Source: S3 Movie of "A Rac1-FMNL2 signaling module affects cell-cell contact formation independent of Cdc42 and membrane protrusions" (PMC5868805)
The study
The authors use human breast epithelial MCF10A cells, CRISPR knockout of the actin assembly factor FMNL2, siRNA and light-controlled Rac1 to ask how FMNL2 and the Rho GTPases Rac1 and Cdc42 act in membrane protrusions and in the formation of cell-cell contacts.

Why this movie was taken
It follows neighbouring living cells as they meet, apparently without experimental stimulation of Rac1. The cells are FMNL2 knockout MCF10A cells stably expressing FMNL2-GFP (shown in grey; brightness reports where FMNL2-GFP is), transfected with the siRNA named at the bottom left. Confocal time-lapse, 63x objective. The first frame is labelled control si, 0 min, and the last Rac1 si, 58 min, so the conditions seem to be shown one after another, with different cells and probably a restarting clock; a Cdc42 siRNA section is likely but was not checked. Frame interval and scale are not stated.

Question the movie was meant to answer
Where is FMNL2-GFP before, during and after cells meet, and does this differ between the siRNA treatments?

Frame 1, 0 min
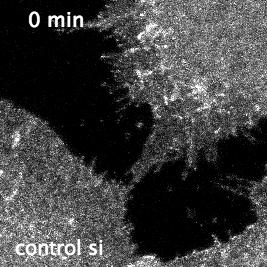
These are mammary epithelial cells at the stage before they close into a sheet, when actin-driven protrusions search for neighbours and first touches can mature into cadherin-based junctions. FMNL2 is a formin: it stays near actin filament barbed ends and promotes their elongation. From other work, it is autoinhibited until a Rho GTPase binds it, and its lipid-modified N-terminus helps hold it at membranes. Active Cdc42 binds its N-terminal half directly, whereas normal Rac1 showed no binding in the same assay (PMC4432619). FMNL2 has nevertheless been linked to Rac1-induced junction assembly (PMC11171801), so Rac1 may act on it indirectly. Because these cells lack their own FMNL2, the GFP fusion stands in for it, and Rac1 depletion can test whether its placement depends on that GTPase.

In this control state, the cells have only partly met. Dark gaps, probably bare substrate although non-expressing cells would also look black, still separate them. The upper cell is extending thin spikes from a ragged margin and sends a narrow process down to the lower-left cell, where they touch or nearly touch. The lower-left cell's facing edge is smoother, with a few short projections. Most FMNL2-GFP is diffuse, probably a large cytosolic, inactive pool, with brighter patches and streaks behind the upper cell's margin that could be membrane folds or vesicles. No continuous FMNL2-GFP line marks the narrow meeting point, so recruitment to a junction is not yet evident.

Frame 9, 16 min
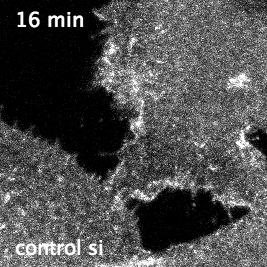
The upper cell is closing the gap with a broad lamellipodium, but it loses and then remakes its link to the lower-left cell on the way. In the first minutes its narrow process widens into a thin sheet with spikes ahead of it. The sheet surges across the gap by about 8 min and partly withdraws by 10 min, leaving fine strands that are probably filopodia or retraction fibres. From 10 to 14 min little more than thin, faint threads joins the two cells. The upper cell then settles into a compact edge that by 16 min meets the lower-left cell over a wider front and reaches the cell below on the right. Such cycles are typical of branched-actin protrusion pulled back by myosin. The lower-left cell's margin stays comparatively quiet, so the upper cell does most of the reaching.

FMNL2-GFP is now brighter along the upper cell's edges, clearest by 14–16 min around the shrinking gaps, consistent with recruitment of the active formin, although folded ruffles would also raise the signal. Where the cells have joined, no sustained bright line is evident, so FMNL2 so far follows protruding or ruffling edges more clearly than the new contacts.

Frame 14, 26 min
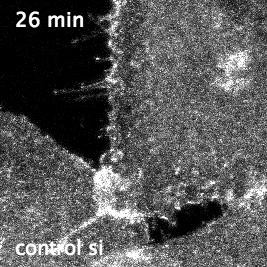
The remade contact is now maturing, and FMNL2-GFP is concentrating there. At 18 min a thin bright line appears where the upper and lower-left cells meet. It blurs at 20 min, then grows from 22 min into a dense patch, with bright lines reaching along the neighbouring cell borders by 26 min. This modifies the earlier picture of FMNL2 mainly at free edges. Local Rho GTPase activity could be recruiting the formin to build junctional actin, but the patch is broad, so overlapping or folded lamellae probably add signal.

Away from the contact, the upper cell pushes another lamellipodium into the large gap at 18 min, then withdraws it by 22 min. Its edge straightens, probably under actomyosin tension, and leaves FMNL2-GFP-positive threads, likely retraction fibres or filopodia. The small gap on the right has closed and the lower one is shrinking, so sealing advances from existing contacts while the open edge pulls back.

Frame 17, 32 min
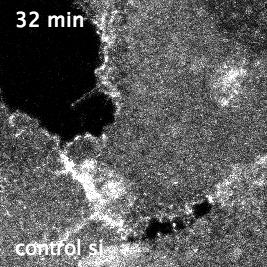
The contact is now lengthening like a zipper, and FMNL2-GFP is sharpening from a broad patch into a band along it. By 28 min the patch resolves into a bright line where the upper and lower-left cells meet. That line extends toward the large gap through 32 min, as the upper cell advances a small lobe with an FMNL2-GFP-positive rim into the corner. This strengthens the case for recruitment to the junction, probably supporting actin assembly as membranes are pressed together, though the haze on the upper cell's side still suggests overlapping or folded lamella. The border between the lower-left cell and the cell below dims by 32 min, so enrichment may be strongest while a contact is growing.

Along the open edge, most of the threads disappear and the straight margin becomes scalloped, consistent with renewed local protrusion beside retracting stretches. The lower gap almost seals by 30 min, apparently bridged at several points rather than closed from one end, but the remaining pockets have widened again by 32 min. The bridges there therefore hold only briefly while the main contact keeps growing.

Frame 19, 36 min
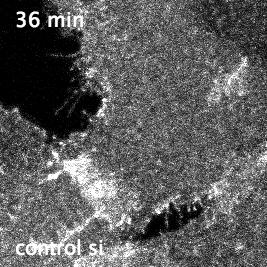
The upper cell is pushing into the large gap again while its contacts behind are being remodelled. Its open edge advances, most strongly along its upper part, and sends out thin FMNL2-GFP-positive spikes. These are probably filopodia, because they appear or vanish within about 2 min ahead of an advancing margin, whereas retraction fibres would trail a withdrawing one. FMNL2 in them fits barbed-end elongation.

The lower seam keeps reopening: its pockets enlarge and nearly merge by 34 min, and at 36 min a slit is crossed by roughly parallel threads. The threads are probably tethers held by early adhesions while contraction pulls the membranes apart.

At the main contact, the sharp FMNL2-GFP band spreads back into a broad patch, and a bright streak reaches into the lower-left cell's territory, perhaps an overlapping protrusion. The sharpening I described was therefore temporary. The border between the lower-left cell and the cell below brightens again, which weakens the idea that enrichment fades once growth stops.

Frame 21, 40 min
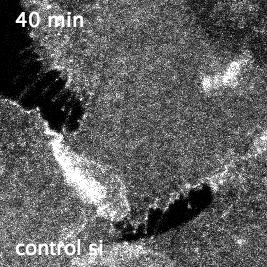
The upper cell is now closing the large gap along a broad front, advancing strongly along its upper part while the contact corner hardly moves. Roughly parallel, FMNL2-GFP-positive spikes fan out ahead of this edge, and by 40 min some reach close to the lower-left cell. Because the margin keeps advancing behind them, this supports filopodia over retraction fibres. The lower-left cell's facing edge smooths and gains a bright rim near the contact, perhaps an early response to touch.

At the main contact, FMNL2-GFP consolidates by 38 min into a continuous band, and the streak into the lower-left cell's territory disappears, so that protrusion was transient. The band is sharp toward the lower-left cell but diffuse toward the upper cell, where a fainter curved outline encloses a lens-shaped zone at 40 min. Overlapping lamellae probably explain this zone, so junctional recruitment and doubled membrane remain hard to separate.

The lower slit persists, loses most of its threads and lengthens toward the main contact, so sealing there is still failing as enrichment strengthens next to it.

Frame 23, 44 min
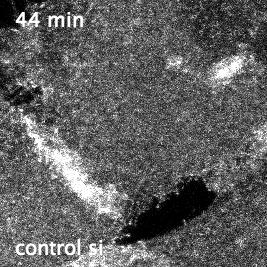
The upper cell has nearly closed the large gap, and its contact with the lower-left cell is zipping along the newly joined edges. Up to 42 min the margin advances steadily, the contact corner moves forward a little, and FMNL2-GFP-positive spikes appear to reach the lower-left cell's edge. The lamella then surges, leaving by 44 min only a small pocket and a remnant higher up. Filopodia probably make the first touches and branched actin fills in the sheet behind them.

FMNL2-GFP extends almost to the pocket, as a thin line on the newest stretch and a broader band on the older one. Enrichment thus accompanies contact within about 2 min, although the lower-left cell's rim was already bright there, so some may predate touch. The lens-shaped outline has gone by 42 min, as expected of transient overlap, yet the band persists, favouring junctional recruitment.

The lower slit instead widens as its threads disappear, consistent with failed tethers under tension, while nearby borders dim.

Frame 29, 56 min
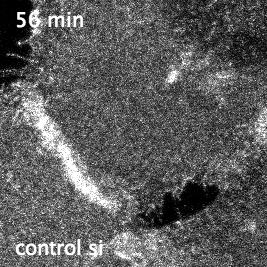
The main contact is compacting into a steadier junction and holding while the upper cell retracts beside it. The small pocket closes by 46 min, extending the FMNL2-GFP line along the newly joined edges. The band then broadens, and at 48–50 min paired outlines enclose a dimmer zone, probably overlapping lamellae again. From 52 min it narrows into a compact band that persists to 56 min. Signal outlasting this second overlap strengthens the case for junctional recruitment. At 56 min it is about 2.5 times as bright as the cytosol beside it, somewhat more than two stacked cell layers would give, although membrane folding and an uncertain display black level leave room for doubt.

Above the contact, the upper cell's edge withdraws after 50 min and reopens the gap, leaving FMNL2-GFP-positive threads, likely retraction fibres. The joined stretch does not peel apart, suggesting that adhesion there now resists contraction.

The lower slit has begun sealing again. It narrows from 46 min to about half its earlier area by 52 min, with bridges splitting it, then gains some area back at 54 min as bridges partly give way, yet its end nearest the main contact closes. That new seal shows little FMNL2-GFP, so strong enrichment does not accompany every closure.

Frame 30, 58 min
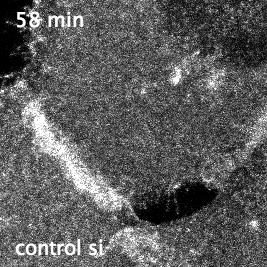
The upper cell is pulling back again from the lower slit while its FMNL2-rich contact with the lower-left cell holds. Its margin withdraws near the main contact, most bridges disappear and the slit becomes a smoother pocket crossed by a faint thread, whereas the opposite edge hardly moves. This fits contraction in the upper cell breaking weak early adhesions. The low-FMNL2 sealing seen at 52–56 min was therefore at least partly temporary. Strong FMNL2-GFP and durable contact go together here, but that does not show that FMNL2 stabilizes the junction.

At the main contact, the band broadens toward the slit and continues as a thin line along the pocket's end. Renewed lamellar overlap or further recruitment could explain the broadening, so the compaction I described was not a final state. FMNL2-GFP also forms a longer diffuse streak along the upper cell's right-hand border. By the open gap, the margin no longer clearly retracts, although its threads rearrange.

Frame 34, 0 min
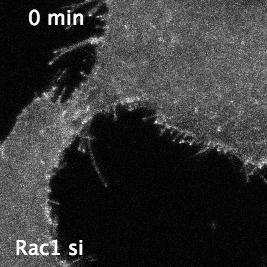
The movie now restarts with different cells, treated with Rac1 siRNA, so differences from the last control frame are not changes over time. Rac1 normally activates the Arp2/3 complex through WAVE to build branched-actin lamellipodia, so this section tests whether FMNL2 can still reach edges and contacts when Rac1 is depleted. How complete the depletion is cannot be seen here.

An upper-right cell and a lower-left cell already appear joined at a narrow neck, with open space on both sides. FMNL2-GFP is mostly diffuse, but it dots their ragged free margins and fills thin spikes, including a long curved one near the neck. FMNL2 therefore still reaches the cell periphery, perhaps through Cdc42 or its lipid anchor. One frame cannot separate filopodia from retraction fibres.

At the neck, FMNL2-GFP forms only short, patchy streaks rather than the control's continuous band. This may reflect Rac1 loss, but the control contact also began without a band, so the comparison must wait.

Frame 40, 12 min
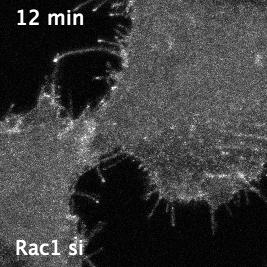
The Rac1 siRNA-treated cells can still protrude as a broad sheet and extend their contact. The upper-right cell advances its lower margin into the open space, fastest after 6 min, with FMNL2-GFP concentrated along the front at 10 min and spikes ahead of it by 12 min. Residual Rac1 or another route, perhaps Cdc42-driven, could support this.

At the contact's lower corner, spikes span the narrowing gap by 8–10 min and the sheet fills in behind them, widening the neck. FMNL2-GFP gathers there into a patch but no continuous band. It can therefore still reach this contact, though membrane overlap may contribute.

On the opposite side, both cells withdraw and enlarge the upper gap, so the pair is shifting as well as spreading. The long spike there lengthens from a nearly fixed tip, indicating an anchored retraction fibre, and thin strands from the lower-left cell join that tip from 8 min. The curved spike near the neck also keeps its tip but shortens as the advancing margin covers its base.

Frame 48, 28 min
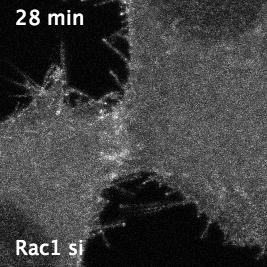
The Rac1 siRNA-treated pair is lengthening its contact and moving it without breaking it. The lower-left cell now does more of the pushing: its facing edge advances into both flanking gaps, while the upper-right cell gives way beside the contact. The upper-right cell's lower front is also changing from advance to withdrawal. Its part nearer the contact stops by about 14 min and soon draws back, while its far part advances until 20–24 min and has retreated a little by 28 min. The upper-right cell's upper margin hardly moves, so stage drift does not explain the shift. At the contact's lower corner, a looped FMNL2-GFP-positive process encloses a pocket at 22 min that is filled by 26 min, again suggesting that spikes scaffold a sheet.

FMNL2-GFP stays enriched at the contact throughout. At 16 min it narrows into a compact streak across the neck, about twice the neighbouring cytosol, so it can focus under this treatment. From 18 min it spreads into a broad, patchy zone. Rac1 may help keep FMNL2 focused or compact the junction; overlapping membrane and different contact geometry are alternatives.

The long retraction fibre's tip shifts between 12 and 16 min, as the lower-left cell's strands let go of it, so its anchor probably slipped. The lower-left cell extends a fan of long FMNL2-GFP-positive spikes into the upper gap from 22 min, showing that protrusion with FMNL2 persists under this treatment.

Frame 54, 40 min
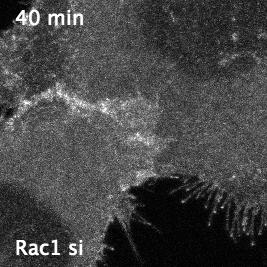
The Rac1 siRNA-treated cells now seal most of the upper gap and build a continuous FMNL2-GFP line along the new contact. The gap stays open through 32 min, with spikes from both cells. By 34 min a margin curves in from the upper-right cell's side, and by 36 min a dim sheet, probably its thin lamella, has filled much of the space up to the lower-left cell. FMNL2-GFP marks the meeting edge in segments at 36 min and in a nearly continuous band by 40 min. My suggestion that Rac1 helps focus FMNL2 is therefore weakened: residual Rac1 or Cdc42 may suffice, though the lower-left cell's existing edge signal and membrane overlap could contribute.

The older contact stays broad and patchy as the lower-left cell pushes further toward its neighbour, probably overlapping it. Below, the upper-right cell withdraws, leaving a comb of FMNL2-GFP-positive threads, many bright-tipped and likely retraction fibres, so it spreads on one side while pulling back on another.

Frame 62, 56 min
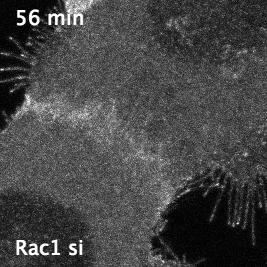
The Rac1 siRNA-treated pair keeps its contact while the cells shift past each other, and FMNL2-GFP becomes uneven along it. The sharp line of 40–42 min loses definition from about 46 min and grows a spiky fringe, probably overlapping lamellae. By 54–56 min its upper stretch survives as a fuzzier band, still about 1.7 times the neighbouring cytosol, whereas the lower part is only slightly above the cytosol. Nearby threads stay crisp, so focus loss is an unlikely cause. The control band ended brighter, so weaker maintenance after Rac1 depletion is possible, but one pair per condition, shown at different display contrast, cannot establish it.

The lower-left cell pushes into the lower gap, its spikes and small enclosed pockets being overtaken by the sheet. Its nucleus follows, suggesting whole-cell migration. From 48 min the upper-right cell withdraws its far left margin, reopening space but not unzipping the remaining contact, so adhesion there withstands this movement. New FMNL2-GFP-positive threads are left behind, while several lower comb tips stay fixed as the margin recedes, supporting anchored retraction fibres.

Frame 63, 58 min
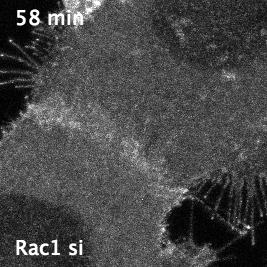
The lower-left cell is reaching across the lower gap to its neighbour, so FMNL2-containing protrusions still form rapidly under Rac1 siRNA. Within 2 min, a long straight FMNL2-GFP-positive process spans from the contact's lower corner to the tips of the upper-right cell's comb. A second one runs there from the advancing lower lamella, and a bright node marks where they meet. They are probably filopodia touching anchored retraction fibres, although a sheet that surged and collapsed between frames could leave similar strands. Behind them, the lower-left cell's margin moves forward, while the comb tips largely stay in place.

At the cell-cell contact, FMNL2-GFP partly regathers in the lower part, into a broad but still modest patch, and brightens a corner beside the gap, while the upper stretch stays a fuzzy band. The fading of the lower part was therefore not a steady decline, which weakens the case for poorer maintenance after Rac1 depletion. FMNL2 reaches both protrusions and contacts here, which is compatible with Cdc42 or residual Rac1 recruiting it.

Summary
Epithelial cells meet by cycling between actin-driven protrusion and contractile retraction, and some touches become lasting contacts. In the control section, the upper cell sends spikes and broad lamellae toward its neighbour from 0 to 16 min, with FMNL2-GFP brightening at active edges; its first link thins to threads at 10–14 min and is remade by 16 min. From 18 min FMNL2-GFP gathers at the remade contact. It alternates between patch and band as lamellae probably overlap, extends as the gap closes at 40–46 min, and forms a compact band by 56 min. That contact holds while the upper cell retracts beside it and a lower seam, almost closed at 30 min, repeatedly reopens and partly seals.

In a different pair treated with Rac1 siRNA, cells still advance sheets and FMNL2-GFP-positive spikes. Their contact lengthens and shifts without breaking. FMNL2-GFP there forms a compact streak at 16 min, then a broad, patchy zone. A continuous line marks the newly sealed stretch at 40–42 min. By 54–56 min that stretch is a fuzzier band and the older, lower part has faded, partly regathering at 58 min. From other work, Rho GTPases release FMNL2 autoinhibition, and Cdc42 binds FMNL2 directly whereas normal Rac1 showed no binding (PMC4432619); GTPase activity is not visible here.

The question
The movie answers this partly. Before contact, FMNL2-GFP is largely diffuse, with enrichment at edges and spikes (control 0 min; Rac1 siRNA 0–12 min). During meeting it appears at the new contact within minutes (control 18–26 and 44 min; Rac1 siRNA 12–16 and 36–40 min). Afterwards it persists, as a strong band in the control (about 2.5 times the neighbouring cytosol at 56 min) but a weaker, patchier zone after Rac1 siRNA (about 1.3–1.8 times at 56–58 min). Two overlapping cell layers could by themselves give the Rac1 siRNA value, but less easily the control's. Rac1 siRNA therefore does not abolish edge or contact localization. Whether it weakens enrichment is unresolved: there is one pair per condition, knockdown is unknown, and display scaling clearly differs, so the ratios are not strictly comparable. In a companion movie with light-activated Rac1, FMNL2-GFP lines new contacts within about 2 min, but the labelled Rac1 brightens in much the same broad patches, as overlap or shared recruitment would produce. This movie has no Cdc42 siRNA section.

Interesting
1. One control cell keeps an FMNL2-rich contact while its FMNL2-poor lower seam fails (32–58 min). Local FMNL2 might strengthen adhesion, or stable adhesion might recruit it. The association is clear, causation unknown. Imaging E-cadherin alongside FMNL2-GFP, then acutely removing FMNL2 at contacts, would test the order.

2. The control band is sharp toward the lower-left cell but diffuse toward the upper, more protrusive cell (40 min). One cell may supply most of the FMNL2, or its lamella may overlap the other. Confidence is low. Mixing GFP-expressing with non-expressing knockout cells, with a membrane marker and z-stacks, would separate these.

3. Under Rac1 siRNA, FMNL2-GFP persists in comb-like, often bright-tipped threads left by withdrawal, and the neighbour's processes reach their tips at 58 min. In MCF10A cells FMNL2 sits at the tips of growing filopodia (PMC10046779), so some threads may be former filopodia left anchored. Retraction fibres might guide re-contact. I am fairly confident they are anchored, much less so that they guide. Laser-cutting them and measuring where the neighbour protrudes, with a membrane marker to test FMNL2 enrichment, would help.

